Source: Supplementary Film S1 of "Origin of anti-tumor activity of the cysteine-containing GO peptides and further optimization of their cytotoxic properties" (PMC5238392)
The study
GO peptides were designed to block dimerization of the oncoprotein mucin 1. They carry a poly-arginine segment for cell entry, followed by a short sequence with two closely spaced cysteines. The authors apply these and newly designed peptides to cultured human cancer cells and normal cells and examine how the cells respond.

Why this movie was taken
It follows individual living cells over time, alongside flow-cytometry assays of the same cell line. Human HT-1080 fibrosarcoma cells, attached to a glass-bottom dish, are exposed to 5 µM GO-203, a version made entirely of D-amino acids. Single panel, grey transmitted-light image with a 63× oil objective; no fluorescent marker. No untreated cells are shown alongside. The printed clock (h:min:s) runs from 0 to 4 h 22 min, about 1 min per frame; the methods state one image every 30 s for 5 h. Whether clock zero is exactly the moment of peptide addition is not stated. Scale bar 20 µm.

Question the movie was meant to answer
Do the shape, surface or attachment of the cells change during exposure to the peptide, and if so, how and when in each cell?

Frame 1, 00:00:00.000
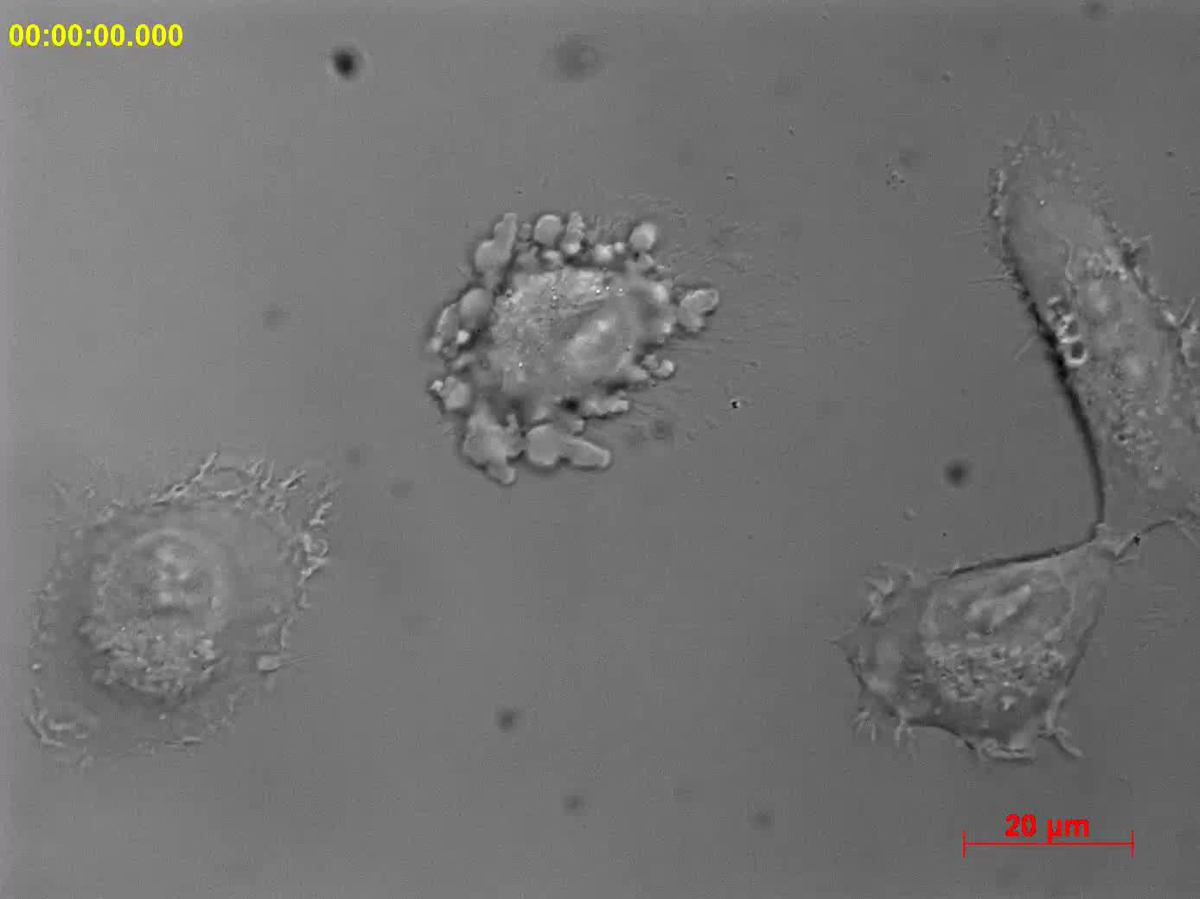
HT-1080 fibrosarcoma cells normally stay spread by balancing integrin adhesions to the glass and actin protrusion against actomyosin contraction, with the plasma membrane tethered to the underlying cortex. GO-203 tests that balance: its arginines should carry it into the cell, where its paired cysteines could engage MUC1 or, more broadly, react with other thiols and disturb redox balance. Its D-amino acids should resist proteases, so exposure may be long-lasting.

Most cells here are still attached and intact. The isolated spread cell has a flat lamella fringed with ruffles and short protrusions around a smooth nucleus with nucleoli and a granular, organelle-rich perinuclear zone. The two neighbouring cells meet at a narrow junction, and their smooth, concave free edges suggest contractile actin cables strung between adhesions.

The central cell differs: it has contracted, and rounded or lobed blebs ring its body, where pressure has probably pushed out membrane poorly held by the cortex. Fine fibres on the glass beside it look like retraction fibres, implying that it was recently spread further that way. Its nucleus is still discernible. With clock zero uncertain and no untreated cells, this could be an early peptide response, blebbing motility, respreading after division or unrelated apoptosis; one frame cannot decide.

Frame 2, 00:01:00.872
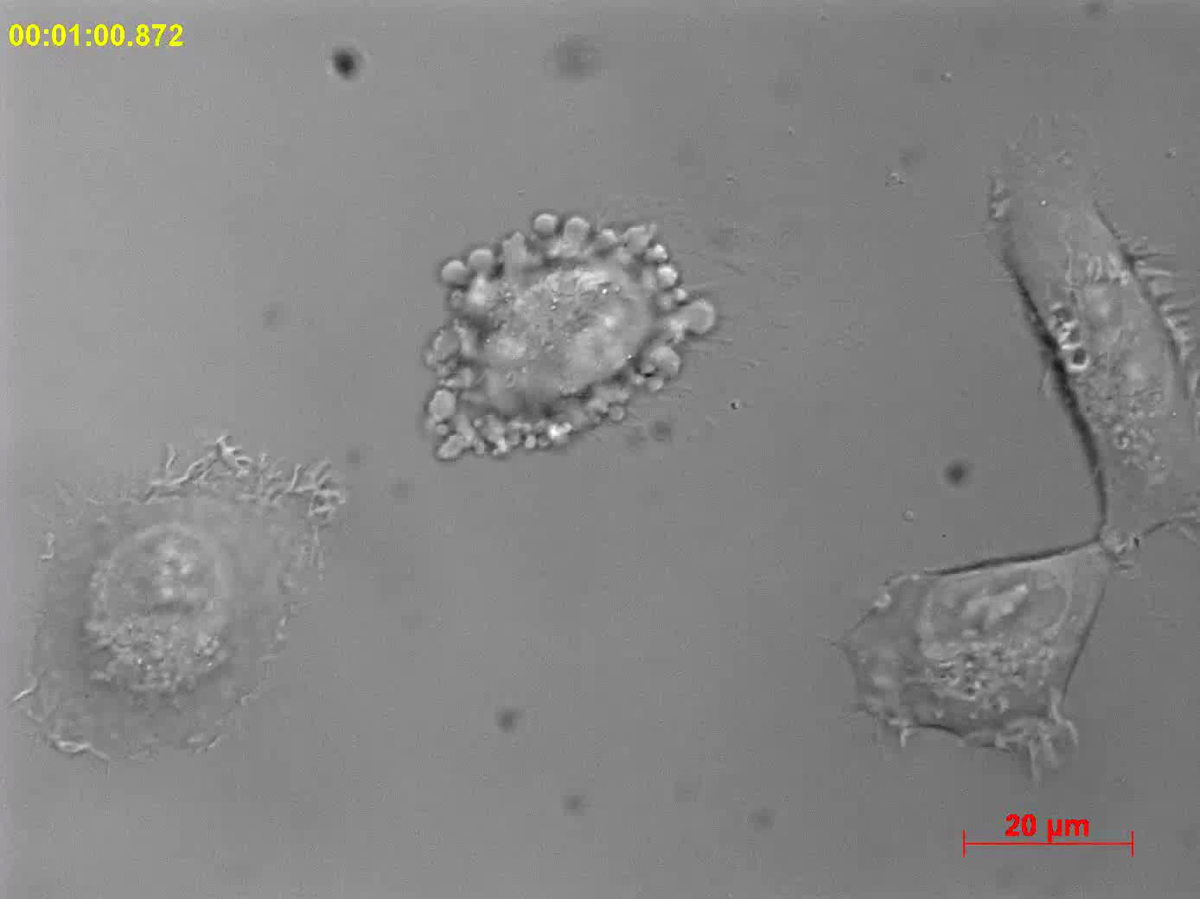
The central cell is blebbing actively. Within a minute, the large lobes along its lower margin have given way to a row of small, round blebs, and the blebs around the rest of its edge have been largely rearranged. In other cells, a bleb inflates within seconds where membrane leaves the cortex, then actin and myosin reassemble beneath it and pull it back over a minute or two. Such rapid remodelling suggests a working contractile cortex and argues against passive swelling of a dead cell. It does not separate apoptosis, in which ROCK-driven contraction also blebs the membrane, from motility or post-mitotic respreading. One-minute sampling is too coarse to follow individual blebs.

The other cells remain spread and are remodelling their edges by protrusion. The isolated cell now has its densest ruffles along the upper margin, while the lower joined cell has extended a ruffled protrusion at one corner and kept its junction. Their actin machinery still works, with no sign of detachment.

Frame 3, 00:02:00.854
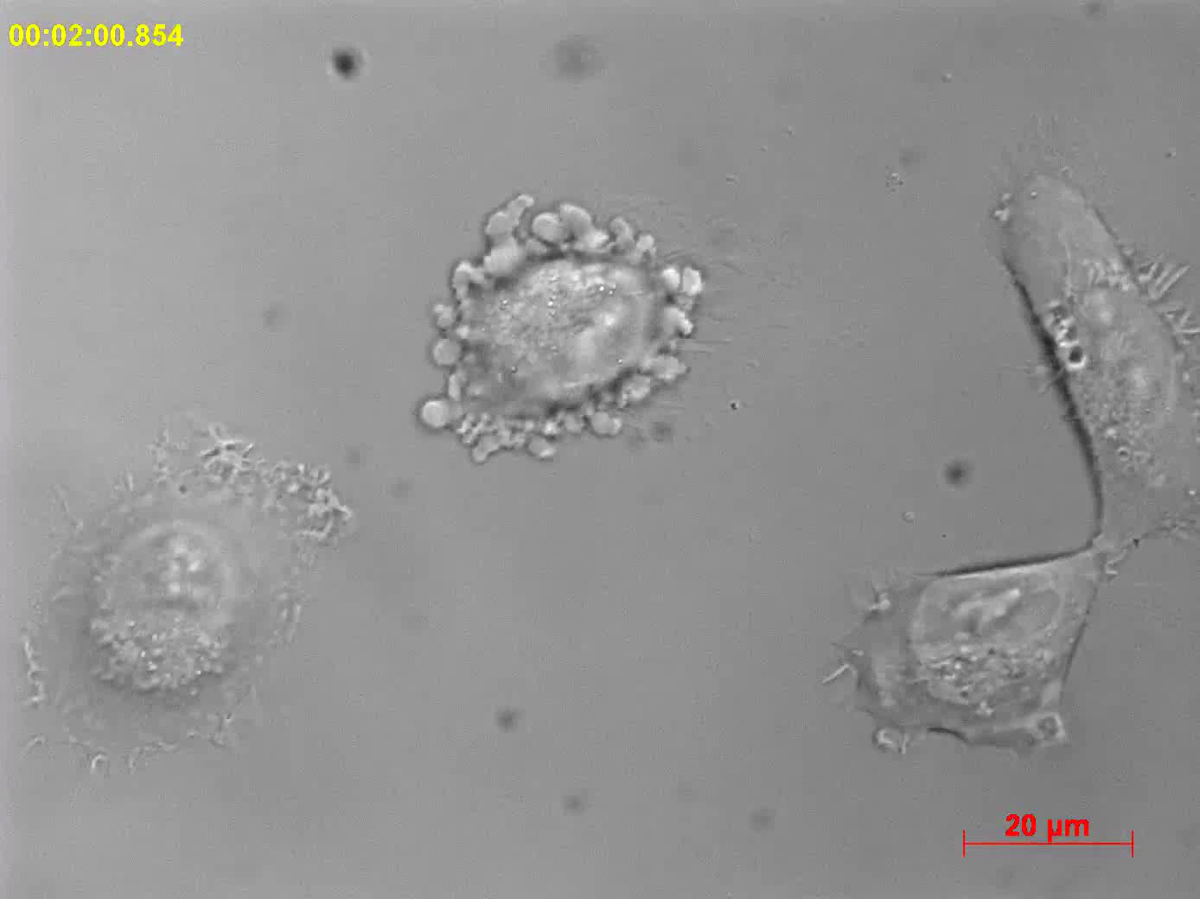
The central cell continues to bleb around its whole margin without spreading again. Nearly every bleb has been replaced or reshaped: the upper edge now carries elongated, knobbly projections where there were separate spheres, and a smooth round bleb bulges from the lower left corner. Such chains probably form when a new bleb bursts from the weak, half-rebuilt cortex of an older one. The granular cell body looks more sharply set off from its blebs, which could reflect continued contraction, though a small focus change could contribute. Retraction fibres still tether its right side to the glass.

The spread cells are cycling their edges. The lower joined cell has pulled back the corner protrusion it had extended a minute ago and has put out spikes on its opposite side, while its partner's upper end has become rounded, with fine fibres beyond it, suggesting slight local retraction. The isolated cell's ruffles now concentrate toward its upper right. All of this fits ordinary protrusion and retraction, so a peptide effect is not yet evident in these cells.

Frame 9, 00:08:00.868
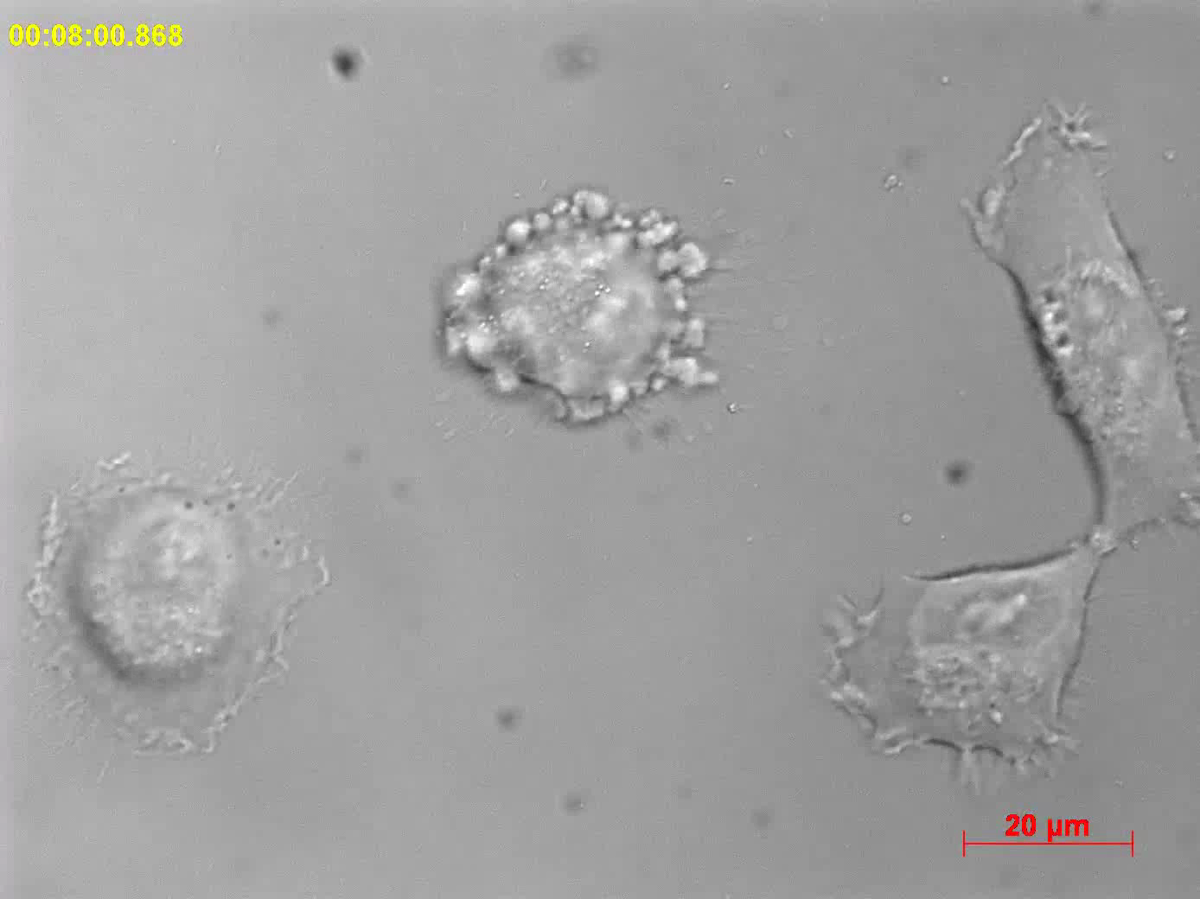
The isolated cell is beginning to gather itself inward. Its lamella has drawn in modestly, leaving fine fibres on the glass, probably retraction fibres, and by 8 min its nucleus and perinuclear organelles sit in a more compact, sharply shaded mound. This suggests that actomyosin tension is starting to outweigh adhesion and the cell centre is thickening, although a focus shift may exaggerate the relief. Its rim still ruffles, so this could be an early peptide effect or ordinary contraction.

The central cell keeps blebbing but has become rounder: its lower-left corner has pulled in, leaving fibres on the glass there, while older fibres persist on its right. Contraction is therefore still reducing its footprint, which makes respreading after division less likely.

The joined cells keep their junction and concave edges. The upper one has pushed a ruffled front from its previously rounded end, so that earlier retraction was transient; the lower one is extending spikes and ruffles along its free margin. The cells are thus not responding in synchrony.

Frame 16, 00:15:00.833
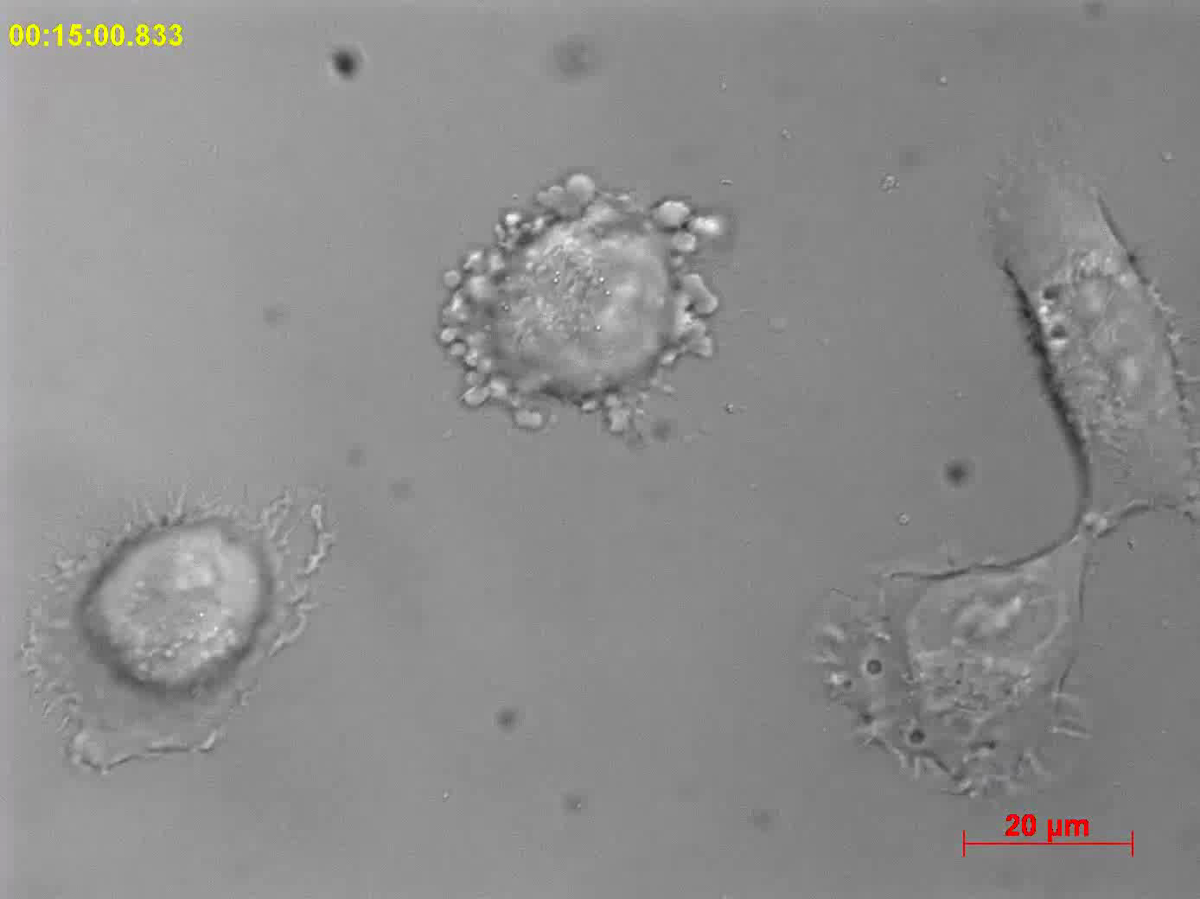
The isolated cell's centre is now contracting faster than its edge lets go. Its nucleus and organelles had gathered into a steep-sided dome by about 11 min and have stayed that way, so the earlier relief was real thickening rather than only focus. Its upper lamella has withdrawn, leaving fibres, yet ruffles return at the upper right and lower left. Actomyosin tension is probably pulling the body up while actin still assembles at the rim.

The central cell still replaces its blebs within a minute. The retraction fibres on its right, distinct at 14 min, look fainter at 15 min, probably because the focus moved slightly, so loss of anchors there is not shown. Its body is intact.

The joined cells keep their junction, but the upper one's ruffled front has faded into a thin, spiky end, suggesting retraction. The lower one's ruffles now extend inward over its lamella, where two round vesicles have appeared. These are probably macropinosomes, a route that arginine-rich peptides can stimulate in other cells (PMC5434003), though ruffling fibrosarcoma cells also form them unprompted.

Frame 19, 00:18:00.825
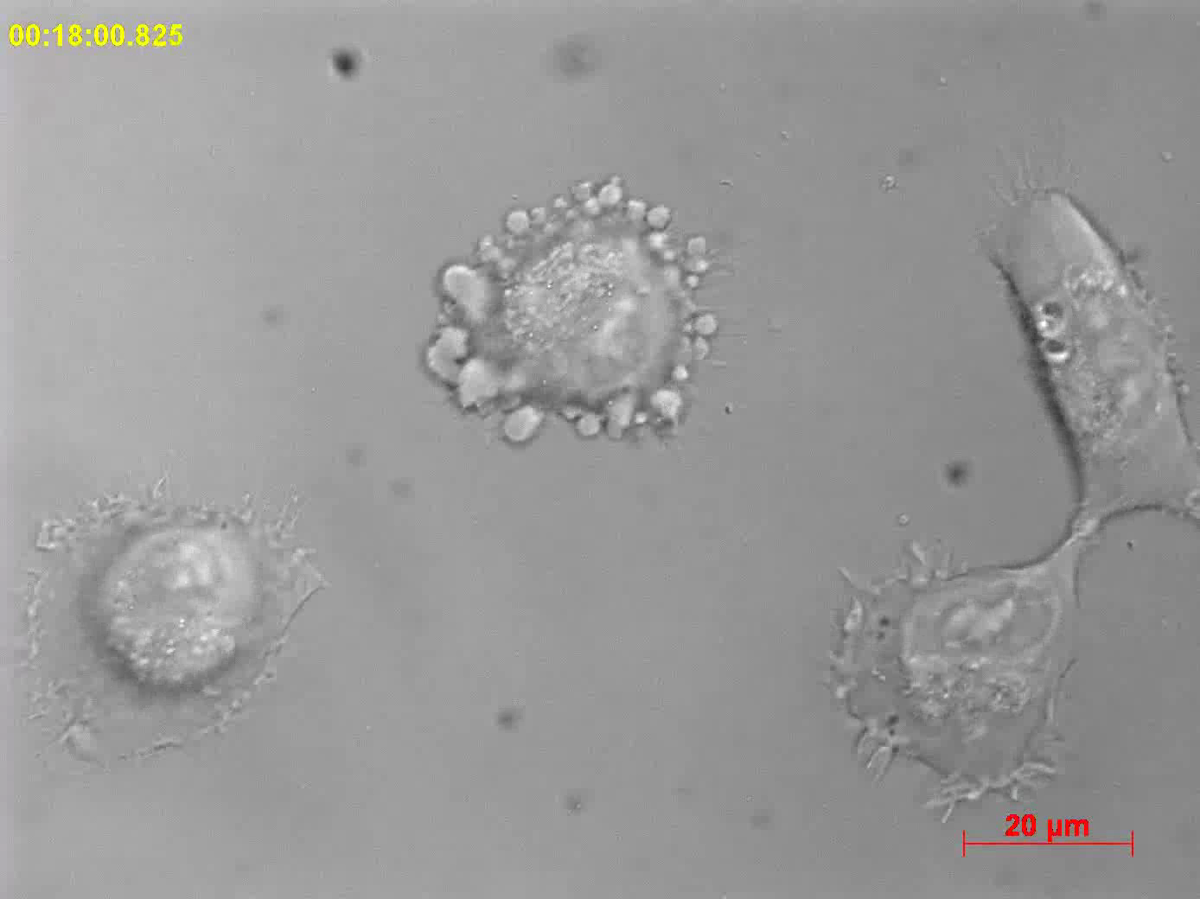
The central cell is still contracting hard enough to drive blebbing, and some blebs are now larger. A broad, compound bleb swelled from its lower right margin by 17 min and was gone a minute later, while large blebs clustered on the opposite side. Membrane probably separates from wider patches of weak cortex, but the rapid recovery means the cortex can still rebuild. Fine fibres still run from its right side to the glass, so contraction has not broken those anchors.

The upper joined cell has clearly retracted its far end, now a smooth, rounded tip with long retraction fibres fanning beyond it. Its partner keeps the junction but has drawn in part of its free margin between spiky ruffles. Its two vesicles have shrunk, consistent with maturing macropinosomes.

The isolated cell remains domed within a thin, attached lamella, showing little further loss of footprint.

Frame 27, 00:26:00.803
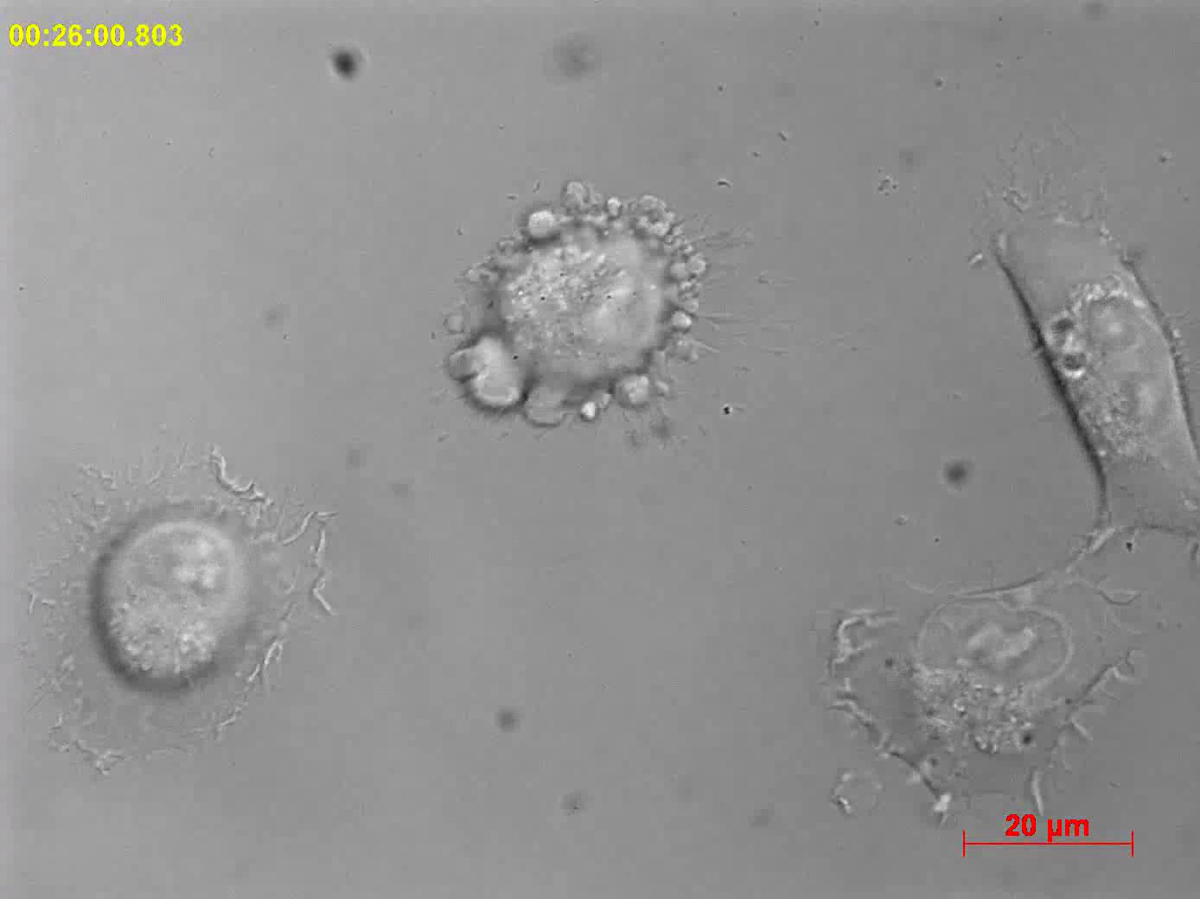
The lower joined cell is spreading rather than rounding. From about 22 min it pushed a ruffled lamella out along its previously smooth side, and by 26 min it lies so flat that its nuclear outline is distinct. Actin-driven protrusion and new adhesion must be exceeding contraction there. Its bridge to the upper cell looks thinner, though still continuous. The upper cell's retracted tip has broadened and sent ruffles back over its fibres, so that retraction was again reversible.

The central cell is drifting the other way. Its largest blebs broke out on the left, then the top, where a two-tiered bleb about 10 µm wide swelled by 23 min and was gone by 25 min, then at the lower left. Weak cortex is therefore not confined to one site, while recovery remains quick. Its body is slightly more compact, with long retraction fibres on the right.

The isolated cell stays domed, but its thin rim again ruffles vigorously without net retreat. After 26 min, exposure has not imposed one shared response.

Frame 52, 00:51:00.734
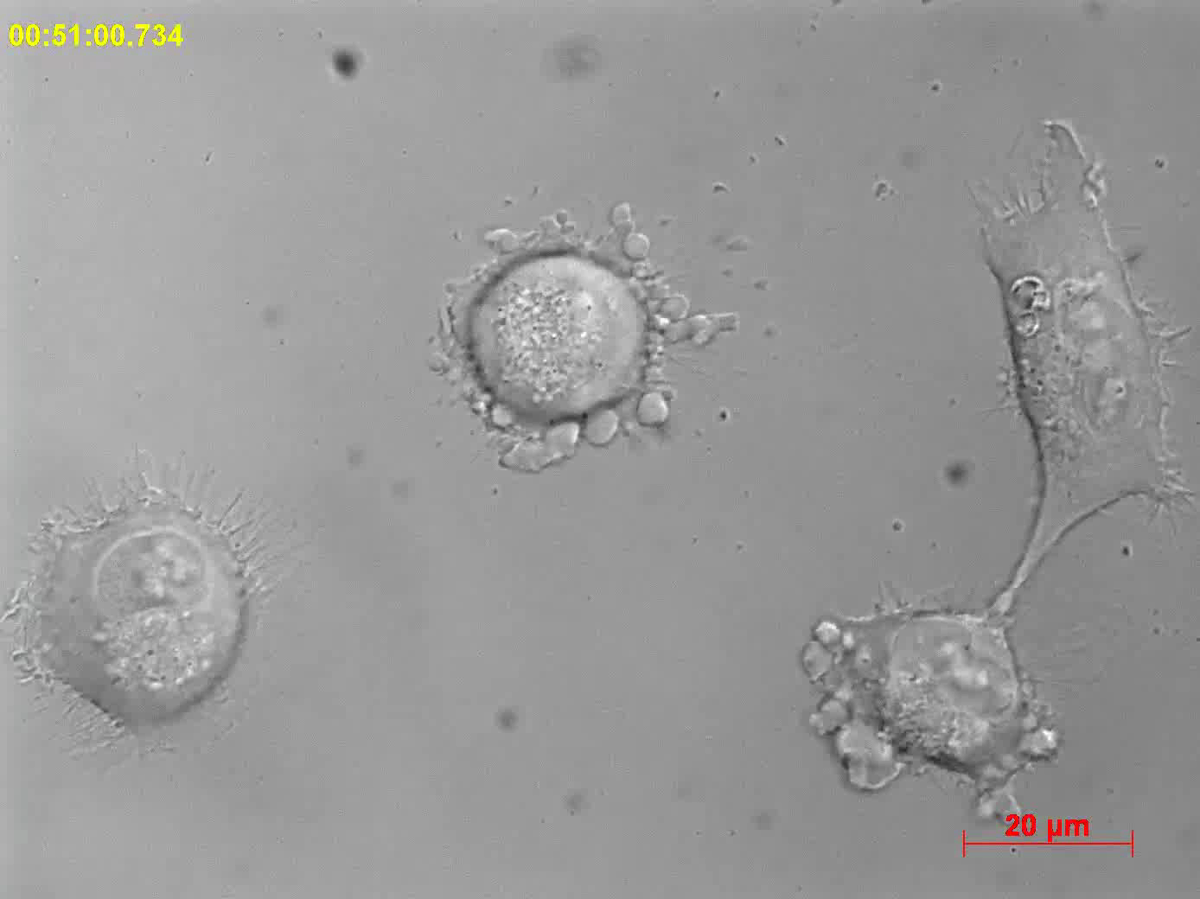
A second cell has now switched from spreading to contraction and blebbing, and fairly abruptly. The lower joined cell was still flat and ruffling at 38 min; by 43 min its right side had pulled in and its body had thickened, and by 51 min rounded blebs crowd its left and lower right margins. Contraction thus preceded obvious blebbing, probably raising pressure until membrane tore from weak cortex. Its bridge to the upper cell has been drawn into a thin but unbroken tether. A delayed peptide effect becomes more plausible, though without controls it is not proven.

The central cell has become almost circular and smooth-domed, its right-hand retraction fibres largely gone, yet its blebs still turn over.

The isolated cell briefly polarised toward the central cell around 30–34 min, then withdrew, leaving radial fibres around a smaller footprint. Its flatter centre and clear nuclear outline show the earlier doming was reversible. The upper cell stays spread and has extended a narrow, ruffled tip.

